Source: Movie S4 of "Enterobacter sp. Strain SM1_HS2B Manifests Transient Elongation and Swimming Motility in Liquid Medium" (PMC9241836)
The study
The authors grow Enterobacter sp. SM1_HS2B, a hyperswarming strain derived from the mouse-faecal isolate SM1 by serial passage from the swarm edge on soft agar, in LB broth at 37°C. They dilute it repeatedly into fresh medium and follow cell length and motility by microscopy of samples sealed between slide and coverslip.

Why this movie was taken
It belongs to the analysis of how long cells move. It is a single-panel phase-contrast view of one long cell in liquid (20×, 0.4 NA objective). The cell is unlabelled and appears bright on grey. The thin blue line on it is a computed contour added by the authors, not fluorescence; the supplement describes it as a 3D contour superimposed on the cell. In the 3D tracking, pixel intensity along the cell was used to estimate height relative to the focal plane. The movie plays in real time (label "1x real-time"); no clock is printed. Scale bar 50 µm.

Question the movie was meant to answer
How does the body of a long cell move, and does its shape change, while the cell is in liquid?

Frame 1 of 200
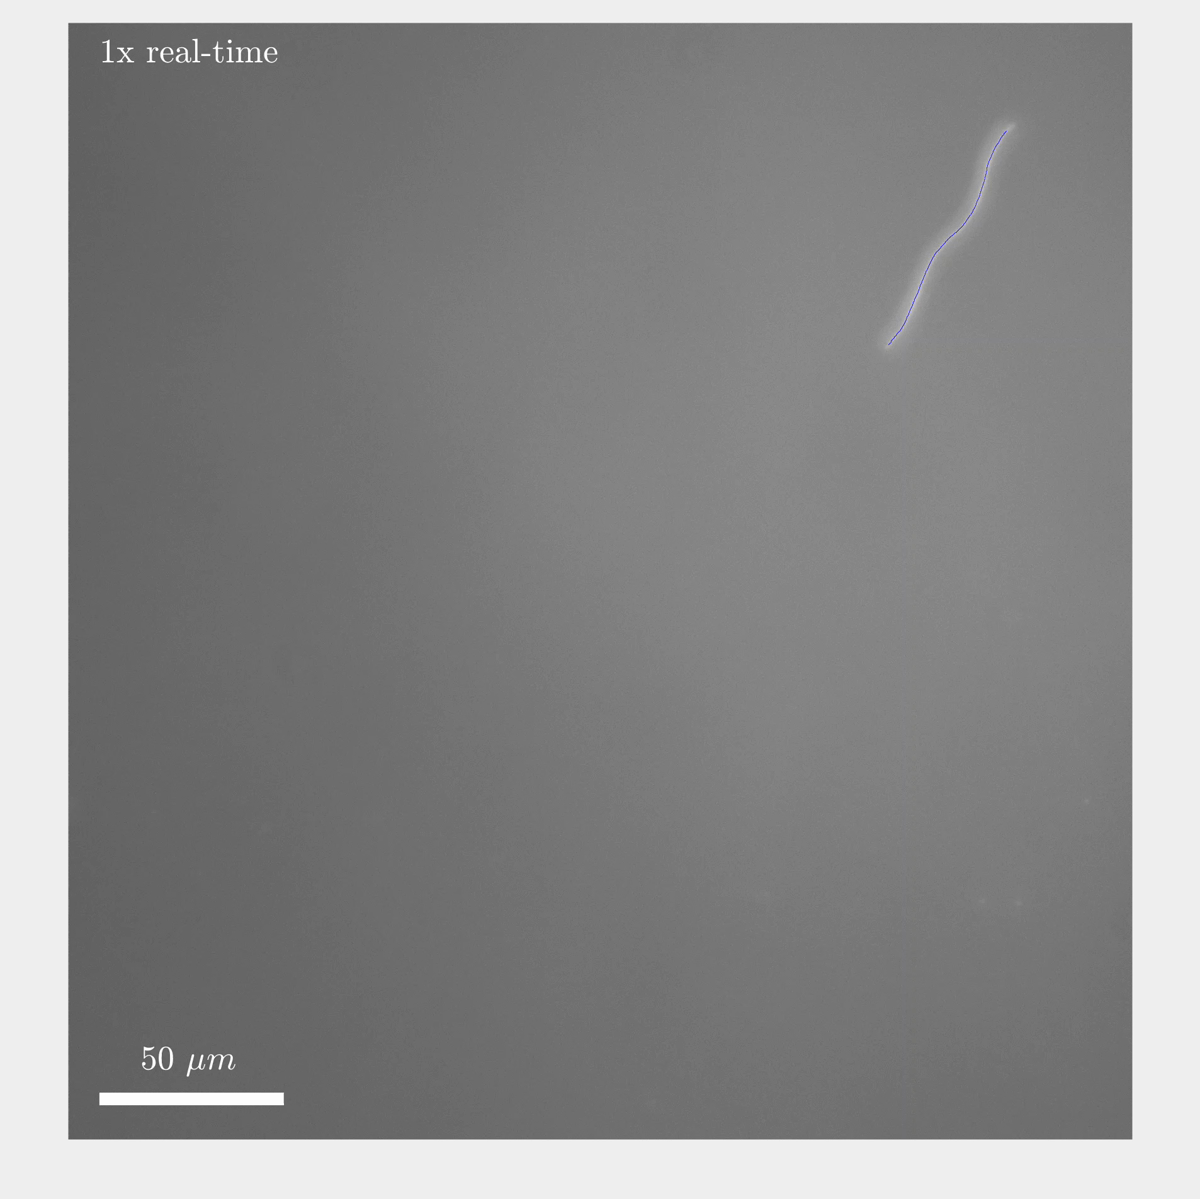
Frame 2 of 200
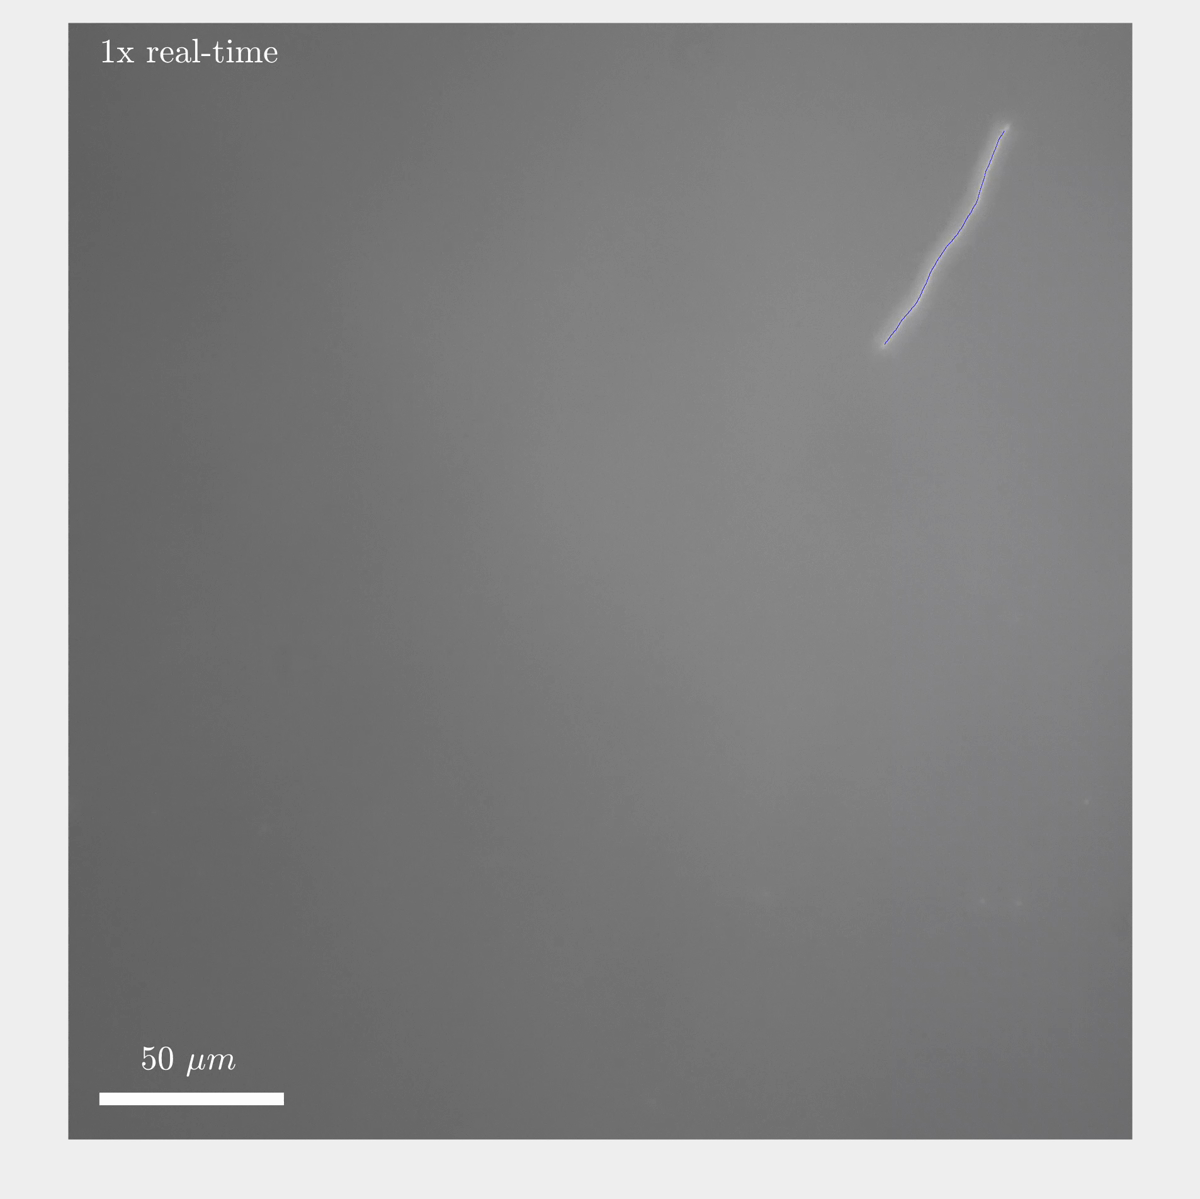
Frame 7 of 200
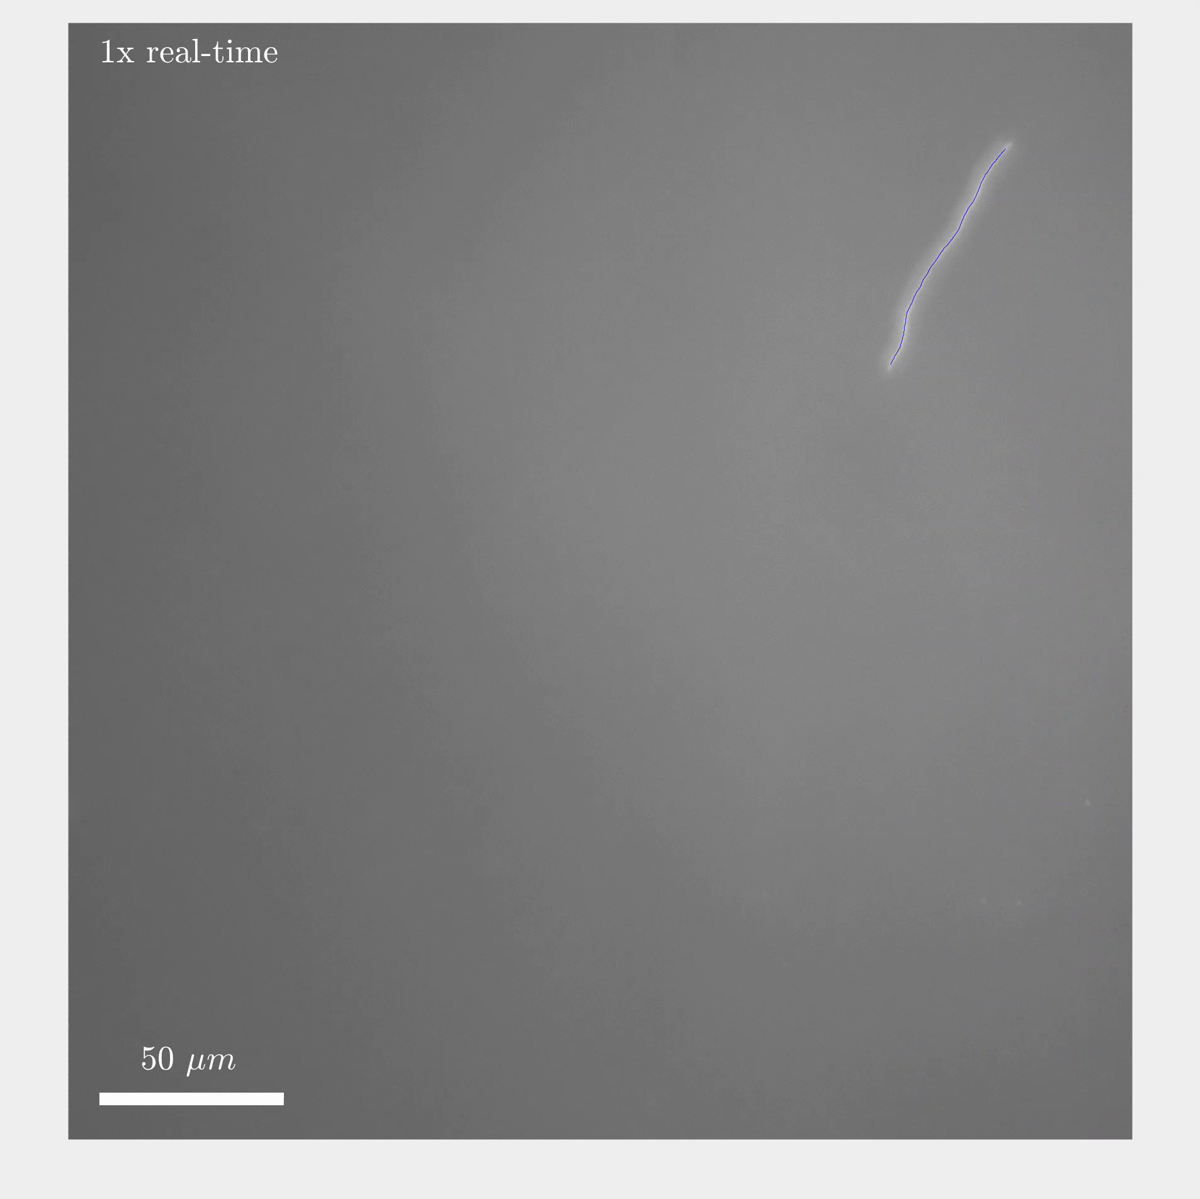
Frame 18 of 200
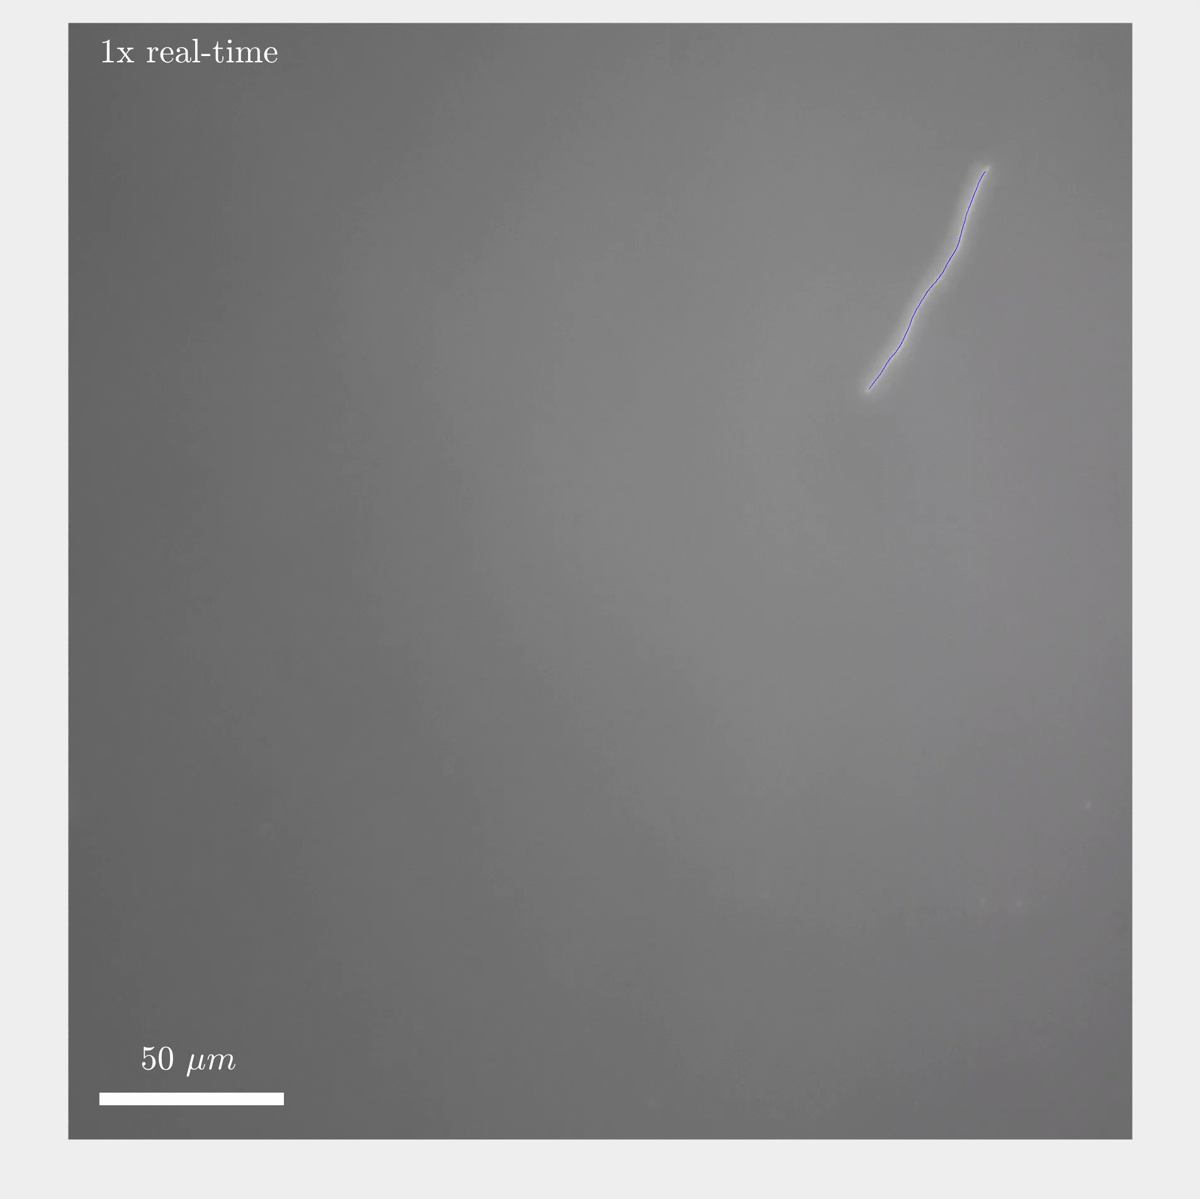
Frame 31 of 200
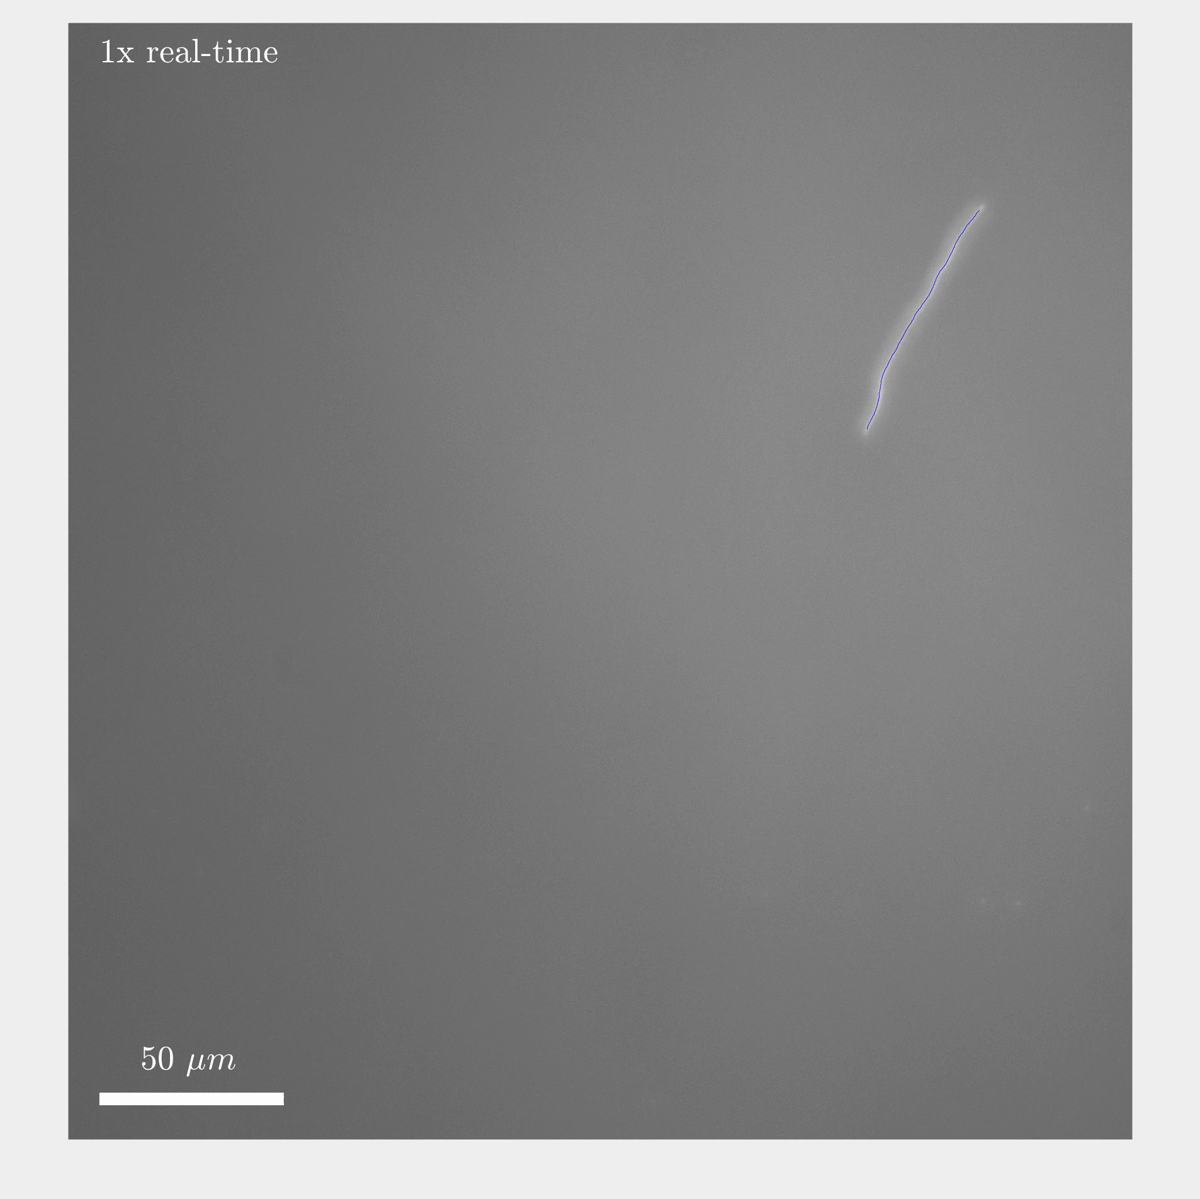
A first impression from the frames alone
The rolling, curved body may itself act as a propeller and supply a substantial share of the swimming. Seen: the bends reach roughly 1.5-2 µm to either side of the axis (my rough reading from the close-ups), are spaced about 40 µm apart, appear to move toward the trailing end, and the cell gains about 5-7 µm per apparent turn. Established: a rolling helix feels more drag across its segments than along them. For a small-amplitude helix the distance gained per turn is about 4π²(ρ-1)b²/λ, where b is bend amplitude, λ is bend spacing and ρ is the drag ratio. Inference: with ρ of 1.5-2 this gives roughly 1-4 µm per turn, or about a fifth to two thirds of the observed gain, without needing the frame rate. My earlier notes called this contribution probably small because the body slips strongly, but a helix can slip strongly and still matter. Flagella would then drive the cell in two ways: by direct thrust, and by torque that turns the body into a slow screw. The flattened, irregular shape and the uncertain roll sense could shrink or reverse this share.

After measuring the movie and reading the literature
Rolling bent filament is barely a propeller
One long bacterium rolls as a rigid bent rod, but its ends and its middle coil in opposite senses, so by calculation its shape supplies only about 2-4% of its swimming; in six neighbouring cells the calculated share was a small help in three and a small brake in three.

A long Enterobacter filament swims while its outline switches between S-shaped and straight. The first reader asked whether this rolling curved body is itself a propeller. No force, flagellum or wall distance can be seen here, so any answer about thrust is calculated.

The basic numbers hold. I tracked the grey cell with the authors' line masked out. The shape changes are those of a rigid body turning about its long axis: two quadrature components hold 99% of the variance. It makes 27 turns, gains 5.67 µm per turn, and bends by 1.6-2 µm. At 37 frames per second the roll is about 33 rad/s, within the paper's range for this length, so its direction is not aliased.

The propeller claim depends on handedness. Rigid roll lets time supply the missing dimension. The body is not one helix: waves run rearward on both end segments but forward in the middle, and mostly cancel (+1.95, -1.92, +1.85 µm²). With no flagella, that body should gain only 0.09-0.17 µm per turn, or 1.6-3%; a rougher lab-frame sum gives 2-4%. A true helix of the reader's dimensions gives 1.2-2.4 µm in the same code. The reader's formula was sound; its one-handed input was not.

Within the movie, roll speeds up by 25% yet swimming ends no faster. This disfavours a dominant screw only weakly: early on, speed did rise about 5%.

Movie S1 adds six long cells. Their highest computed shares are +8, +3, -8, +18, -6 and -15%. With S4, four of seven are forward and three backward. None reaches a fifth over clean windows or whole tracks; one poor window of the out-of-focus +18% cell reads 21%.

The reader's suggested test, gain per turn against bend amplitude squared, comes out positive (r=0.89, seven cells), as the claim predicts. I read it differently: more bent cells do not swim faster but roll more slowly, and the cell with the largest gain has a negative screw term. Rotational drag halves the scatter in roll period, though two of seven cells roll faster than it predicts. The source paper already says curved cells roll more slowly.

The paper reports rigid rotation and credits flagella; its torque models neglect curvature, and I found no body-thrust estimate. I opened Figs 3, 5, 6 and 7; supplement figures were read only through captions. In Movie S2 a filament described as rotating does not translate until swimming starts.

For H. pylori, a review reports a helical-body advantage of at most 15%. A small body contribution is therefore a known kind of result; what remains new is a calculated share of either sign in seven irregular filaments.

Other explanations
1. Body screw supplies a fifth to two thirds (original claim): 0 of 7 cells over clean windows or whole tracks. One 22-frame window of the out-of-focus cell gave 20.6%, but with a poor fit (R²=0.91) as another cell crossed it. About 3% likely for the S4 cell, given the free-body model.
2. Body screw is appreciable in a minority. S1 shares at drag ratio 2: +7.8, +3.4, -8.3, +17.8, -6.3, -14.7%; at 1.5 they are half that. Halves agree within about 1 percentage point. The only cell above +10% drifts out of focus (whole-track R²=0.74; clean windows 17.7-17.8%). So 1 of 7, on the weakest track; about 40% likely. S1 was computed only with the small-slope body-frame formula. Two S1 cells are nearly planar (minor component 5% of variance).
3. Gain per turn rises with bend amplitude squared because of screw thrust. It does rise (7 cells, r=0.89, Spearman 0.96), as the original claim predicted. But speed does not (r=-0.22, p=0.63), period does (r=0.80, p=0.03), and gain correlates negatively, not significantly, with the signed screw term (r=-0.62, p=0.14). The largest gain (9.97 µm/turn) has a negative screw term. Added rotational drag fits better: period over predicted drag has CV 0.17 against 0.34 for period alone. Against it: 2 of 7 cells roll clearly faster than drag alone predicts, and flagellar torque and cell radius are assumed. About 75% likely for drag over thrust.
4. Planar undulation: rejected for the S4 cell; minor/major axis ratio 0.90.
5. Overlay artefact: rejected; the grey image with overlay masked was tracked.

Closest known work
Nearest opened: PMC10058440 (review). It reports about 10% speed advantage for helical H. pylori bodies from resistive-force modelling, and at most 15% from Constantino et al. 2016. Same: a flagella-driven, counter-rotating body as a weak screw. Differs: short helical bodies. Left as new: irregular filaments whose handedness changes along the body (S4 cell) and whose calculated share takes either sign (4 of 7 positive, 3 of 7 negative). Constantino 2016 was not found by search; known only through the review.
PMC13554207 (opened by keywords): curved Vibrio; cites about 5% speed gain in liquid from curvature in one study.
PMC5308837 (abstract only): chiral body shape in trypanosomes; different driver and question.
PMC7940165 (abstract only): flagellar arrangement in elongated peritrichous cells; no body-screw thrust in its abstract.
A Caulobacter study of body helical motion aiding thrust is recalled from memory only; search did not find it.

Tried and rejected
Lab-frame versus body-frame axis: mean net rises from 0.028 to 0.037 µm, a 36% increase, still small. Four 50-frame blocks: net 0.025-0.030. Bead radius 0.4-0.7 µm: little change. First tracking attempt ran out of memory and was rerun. S2 difference tracking was disturbed by flicker in frames 10 and 16; used only qualitatively. Intensity depth used only as a phase check because coherence is modest. Not run: stokeslets on S1 cells, wall effects, flagellar flow.

